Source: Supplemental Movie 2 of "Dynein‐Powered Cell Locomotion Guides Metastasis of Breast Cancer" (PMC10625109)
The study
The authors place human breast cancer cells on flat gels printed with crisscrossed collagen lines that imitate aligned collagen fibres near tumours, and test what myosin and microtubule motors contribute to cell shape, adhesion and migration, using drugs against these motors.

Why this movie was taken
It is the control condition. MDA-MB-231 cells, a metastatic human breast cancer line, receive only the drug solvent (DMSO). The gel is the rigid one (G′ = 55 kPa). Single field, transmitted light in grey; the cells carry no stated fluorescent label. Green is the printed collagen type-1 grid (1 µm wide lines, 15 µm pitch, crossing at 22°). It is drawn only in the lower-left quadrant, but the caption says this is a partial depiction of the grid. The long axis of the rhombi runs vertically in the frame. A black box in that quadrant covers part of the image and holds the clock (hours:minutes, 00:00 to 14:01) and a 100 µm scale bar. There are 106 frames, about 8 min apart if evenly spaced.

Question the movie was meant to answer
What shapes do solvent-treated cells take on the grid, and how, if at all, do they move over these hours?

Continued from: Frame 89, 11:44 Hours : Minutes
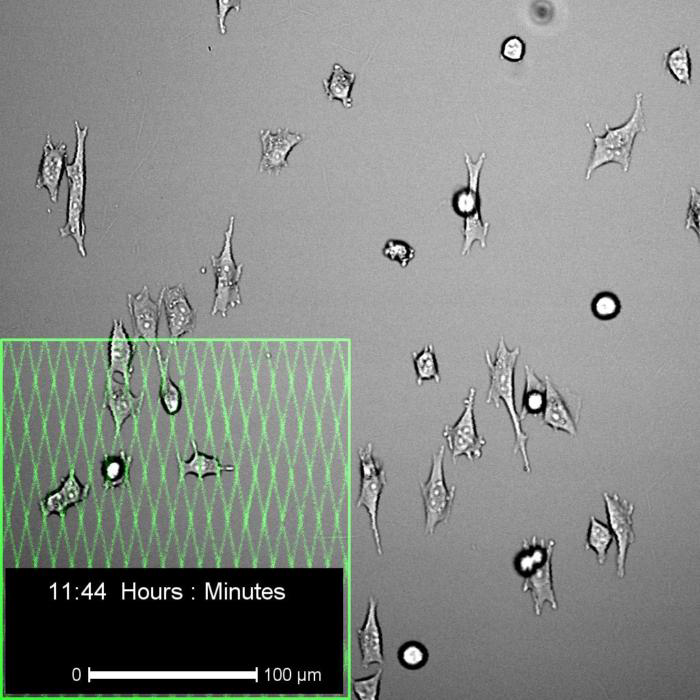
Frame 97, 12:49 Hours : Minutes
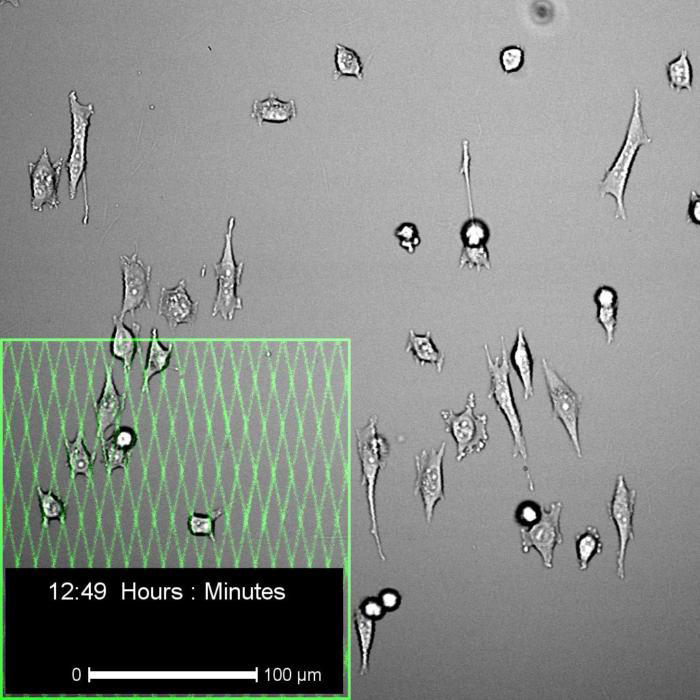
Division resumes: the right-hand sphere was mitotic, becoming a doublet by 12:08, about 95 minutes after rounding, whereas early divisions took 30–70 minutes, so duration varies widely. One daughter flattens into a short spindle by 12:49 while its sister stays round. The lower-edge sphere, lodged against a spindle by 12:08, is also a doublet by 12:49, roughly 90 minutes after rounding. The round sister in the lower central group re-anchors by 12:08 and becomes an aligned spindle, whereas the compact cell nearby rounds and partly respreads without dividing.

On the grid, the transverse cell drops its side arms, turns onto the axis and moves about 36 µm down, ending as a box. The tailed cell follows its upper process about 25 µm. The short sisters left side by side by the 06:48 division thin their junction at 12:24 and part by 12:32, so sisters can stay joined for over five hours. Guidance still fails: one upper cell advances about 22 µm yet lies crosswise. In the upper centre, a spindle draws down from a thread-like tether, apparently carrying its attached sphere. A lower central cell blebs persistently without travelling, so contractility alone does not move it.

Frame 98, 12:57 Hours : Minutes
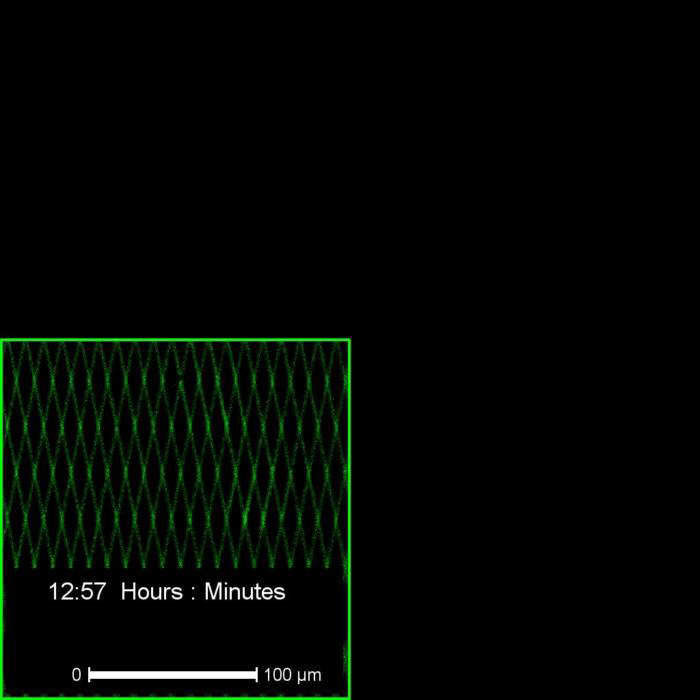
The cells cannot be followed at this time point: the transmitted-light image is missing across the whole field, most likely a dropped exposure, so the dark frame is not evidence of death or mass detachment. Every cell, spread or round, disappears at once within 8 minutes, including those far apart and those held by long anchored processes, which no release of adhesions would plausibly do.

The collagen lines remain where they were, but they are an overlay and probably a still image, so their persistence does not show whether cells pull on or remodel the collagen. Their dimmer look fits the loss of the grey background rather than a loss of ligand.

The state at 12:49 therefore stands as the last evidence. Whether the lower-edge doublet flattens, the round sister at the right re-anchors, or the boxed grid cell respreads stays open over this gap.

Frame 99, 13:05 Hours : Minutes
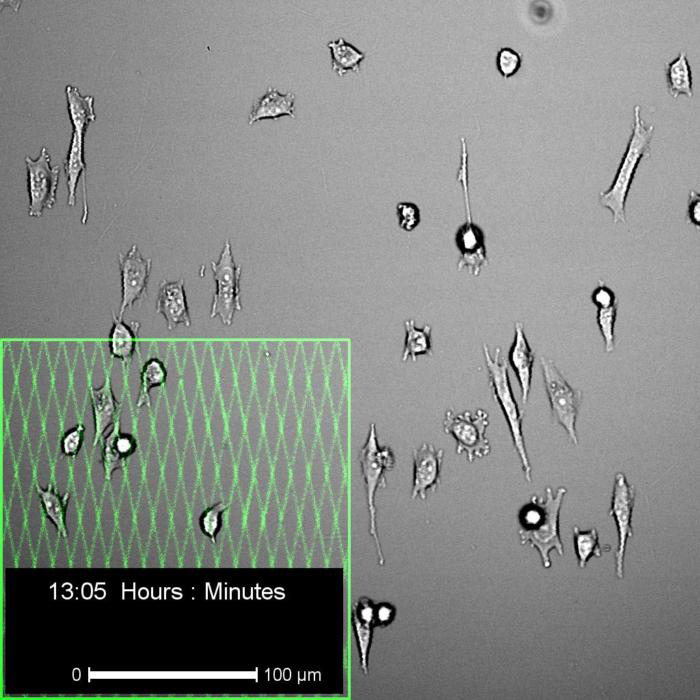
The cells come through the blank frame attached and alive-looking, so it was indeed a dropped exposure. Because the last view of them was at 12:49, changes can't be timed more finely than about 16 minutes.

Re-anchoring after division remains uneven. The lower-edge daughters are still two refractile spheres pressed against the neighbouring spindle, but they are at most about 25 minutes old, and the first grid-edge daughters took about half an hour to flatten, so this is not yet a delay. In other cells, mitotic cells barely grip collagen but strengthen adhesion to neighbours (PMC10104879), which would fit their position. At the right, one sister is still round against its spread, aligned sibling nearly an hour after the doublet appeared, so respreading does not simply follow time since division.

Tension and guidance also persist. The lower central cell is still ringed with blebs, and a thread of roughly 50 µm still runs from the upper-central cell with its attached sphere. Most spindles follow the rhombi, but one upper cell still lies crosswise. The boxed grid cell probably reappears close by as an oval that keeps one sideways process.

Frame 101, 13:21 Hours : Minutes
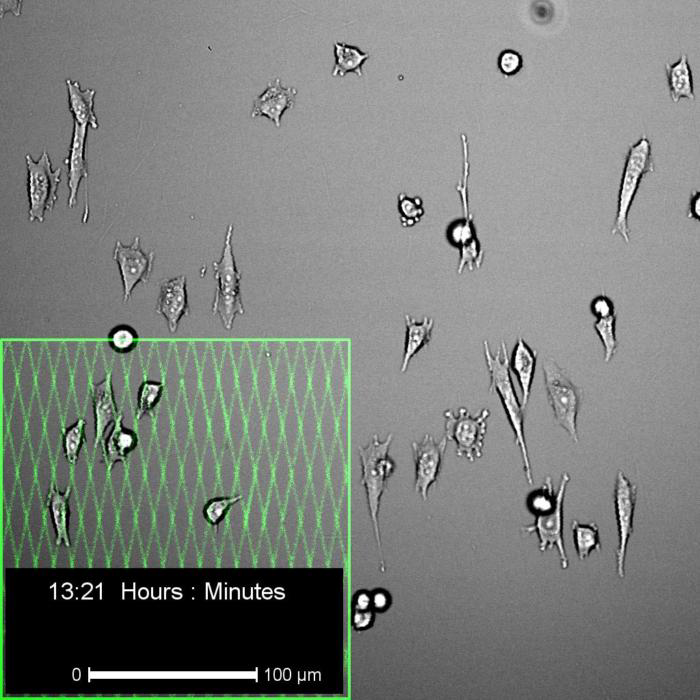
Release and re-anchoring continue, and losing a foothold again comes before rounding. At the lower edge, the spindle holding the two sister spheres keeps its tail to 13:13, then withdraws about 24 µm and rounds within 8 minutes. The sisters move about 8 µm up with it, so they probably cling to that cell more than to collagen. At the grid's upper edge, a cell becomes spherical by 13:13 as its upper neighbour withdraws the touching tail; mitosis is possible, but daughters would have to show it.

The long upper-right cell narrows its lower foot and pushes that end about 10 µm down, while its upper tip holds until 13:13 and then recoils nearly 20 µm.

Guidance partly recovers: a grid cell swings onto the rhombi's axis, a central box extends a tail into a kite, and the crosswise upper cell becomes star-shaped. Another grid cell contracts with its process pointing sideways. The lower central cell still blebs in place.

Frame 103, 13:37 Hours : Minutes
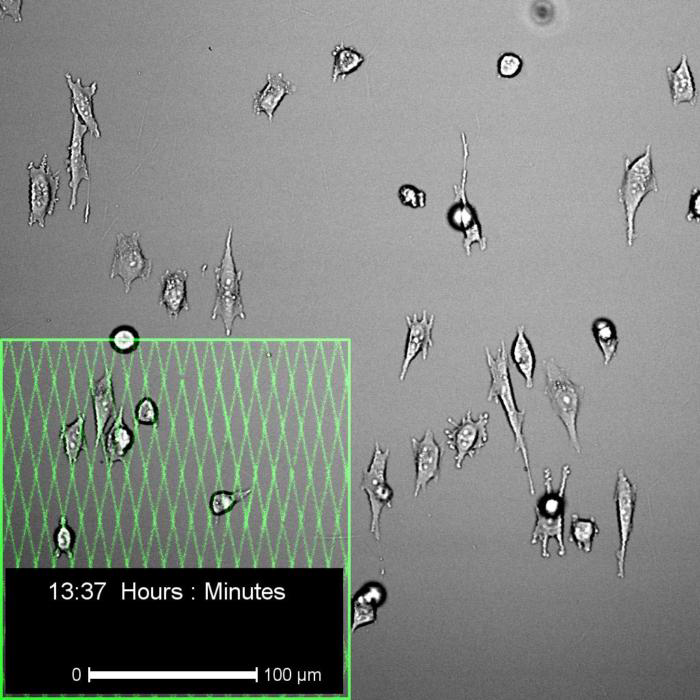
The cells' long processes again prove to be load-bearing: some fail while others reel the body in. In the upper centre, the thread's far tip holds while the cell and its attached sphere move about 8–10 µm back toward it, mostly after 13:29, probably because the thread is contracting as the lower foothold slips. The tailed cell beside the grid instead loses about 18 µm of tail by 13:29; specks stay near the old tip, probably membrane left stuck to collagen. A grid spindle drops its upper end about 18 µm after 13:29 and becomes a dense oval.

Other cells respread. The persistently blebbing lower central cell finally extends a point along the axis, so its blebbing was probably poor adhesion rather than death. At the lower edge, the recently rounded cell flattens again with a sphere still against it. The upper-right cell swaps its club shape for a kite.

The grid-edge sphere remains undivided, and the round sister at the right slides onto its sibling without flattening.

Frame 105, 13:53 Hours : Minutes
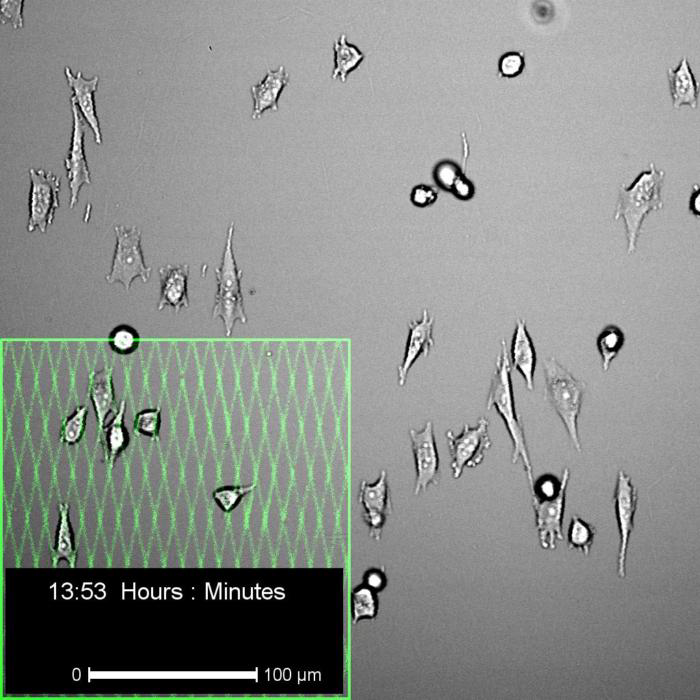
The cells end this stretch still trading footholds, and the upper-centre tether now shows which anchor was stronger. The tethered cell keeps its lower foot until 13:45, then loses it within 8 minutes and draws up roughly 30 µm into a small refractile body beside the surviving thread. Its attached sphere travels with it, supporting the idea that the sphere was held by the cell rather than by collagen. The tailed cell beside the grid drops about 16 µm of its upper process in the same 8 minutes and becomes a box, so tension can break either end.

On the grid, the dense oval re-extends upward into a bottle with two feet, and a round cell respreads as a box with corners, probably new adhesions on the lines. The upper-right kite withdraws about 11 µm of its top and broadens with a concave edge. The blebbing cell spreads obliquely, so its turn onto the axis did not last.

The grid-edge sphere remains undivided after about 40 minutes, still within the range seen for mitosis.

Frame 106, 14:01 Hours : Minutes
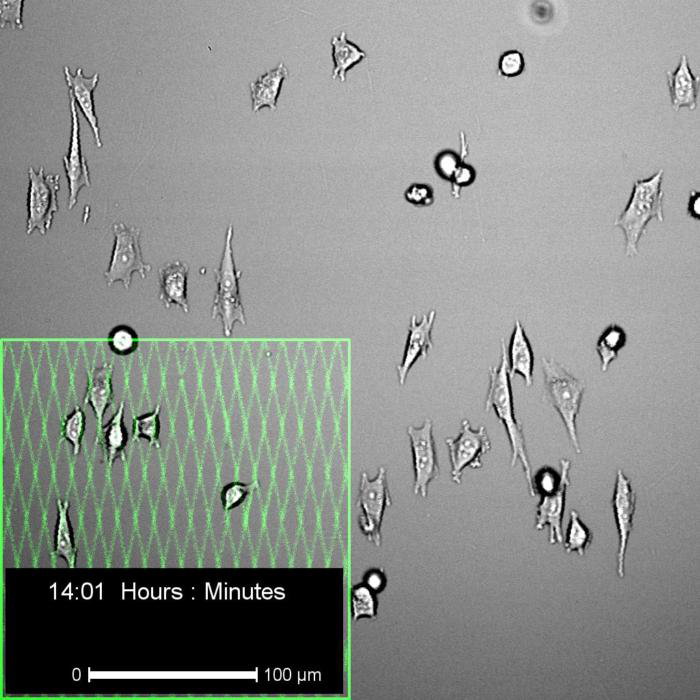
The cells end the recording still re-anchoring, and several turn recent contraction into new footholds. In the upper centre, the tethered cell draws up another 6–7 µm with its sphere still attached, but now puts out a short foot below, so its collapse was not a full loss of adhesion. On the grid, the sideways-pointing cell loses its rear corner and its body shifts about 4 µm toward the surviving process, probably because myosin pulls it toward the stronger anchor. An oval cell turns onto the rhombi's axis and grows a lower tail, while the box gains sharper corners with concave edges between them. The upper-right kite narrows toward the axis and widens its lower foot.

The grid-edge sphere is still undivided after about 48 minutes, and the round sister at the right has not flattened, so both fates stay open. Over 14 hours, these solvent-treated cells take spindle, kite and box shapes and move intermittently, mostly along the axis but in either direction.

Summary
MDA-MB-231 cells hang from narrow collagen lines, probably through integrin adhesions loaded by actomyosin. Concave edges between pointed corners fit this throughout, although in other cells such edges persist without myosin IIA (PMC8391736). Processes extend and bodies creep over tens of minutes, whereas many tails fail within 8 minutes, as expected if adhesions give way under tension. The Y-shaped cell loses a 30 µm tail by 00:56, then climbs about 80 µm by 03:36. The long-tailed cell reverses toward its tail tip, mostly between 02:00 and 02:40. Division interrupts migration: cells rounded by 01:44 become doublets by 01:52 and 02:08, and divisions recur through 12:49. Many daughters respread along the rhombi, but some stay round for nearly an hour or longer. Other cells round briefly and respread without dividing. The blank frame at 12:57 is a dropped exposure. By 14:01 cells are still exchanging footholds, and more are round than at the start. Motor contributions are inferred, since nothing here labels or inhibits motors.

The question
Solvent-treated cells form spindles, kites, boxes and irregular polygons, usually elongated along the rhombi's long axis, and individual cells switch among these shapes. They migrate intermittently, up or down that axis, at about 0.7–0.8 µm/min during the fastest runs; others stretch, recoil or round with little net travel. Compact cells also migrate, and some lie crosswise, so guidance is incomplete. The movie answers clearly for shape repertoire and qualitatively for motion, but only partly overall: mean speed, persistence and shape frequencies need systematic tracking. Best evidence is 00:00, 01:44, 09:04 and 14:01 for shapes, and 01:44–03:36, 05:28–06:56 and 09:52–11:20 for migration.

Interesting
1. Daughters respread unequally, and some may not separate. The first grid-edge daughters flatten about half an hour after cleavage (02:08–02:40), but one sister at the right stays round from 12:08 to 14:01. The uppermost doublet loses its cleft by 02:16 and respreads as one spindle, whereas the lower-right doublet of 04:56 passes through one spindle and later shows a spread and a round body. Chance contact with collagen, unequal inheritance of adhesion machinery, failed cytokinesis or stacking could explain these. The differences are clear; the causes are not. Track a DNA label and paxillin through division, on grids and uniform collagen.

2. Contacts may act as anchors. An oblique pair swings toward the axis after parting at 09:04, another pair moves apart in opposite directions by 11:44, and sisters born at 06:48 stay joined until about 12:30. Mechanical release or contact inhibition of locomotion could explain the partings. Moderately sure of the association; test by laser-cutting junctions and by traction microscopy.

3. Round cells increase, from about one of 27 at 00:00 to roughly nine of 38 at 14:01, several against spread cells, and rounding-to-cleavage takes about 30–70 minutes before 05:00 but about 70–95 minutes in most timed divisions afterwards. Round cells could be mitotic, poorly attached or stressed, and may prefer neighbours to sparse collagen; mitotic HeLa cells grip neighbours more and collagen I hardly at all (PMC10104879). Light damage, ageing medium or chance could lengthen mitosis. The rise is clear in this single field; its meaning is uncertain. Use a DNA label, a death dye, gentle washing, and solvent-free and low-light controls.

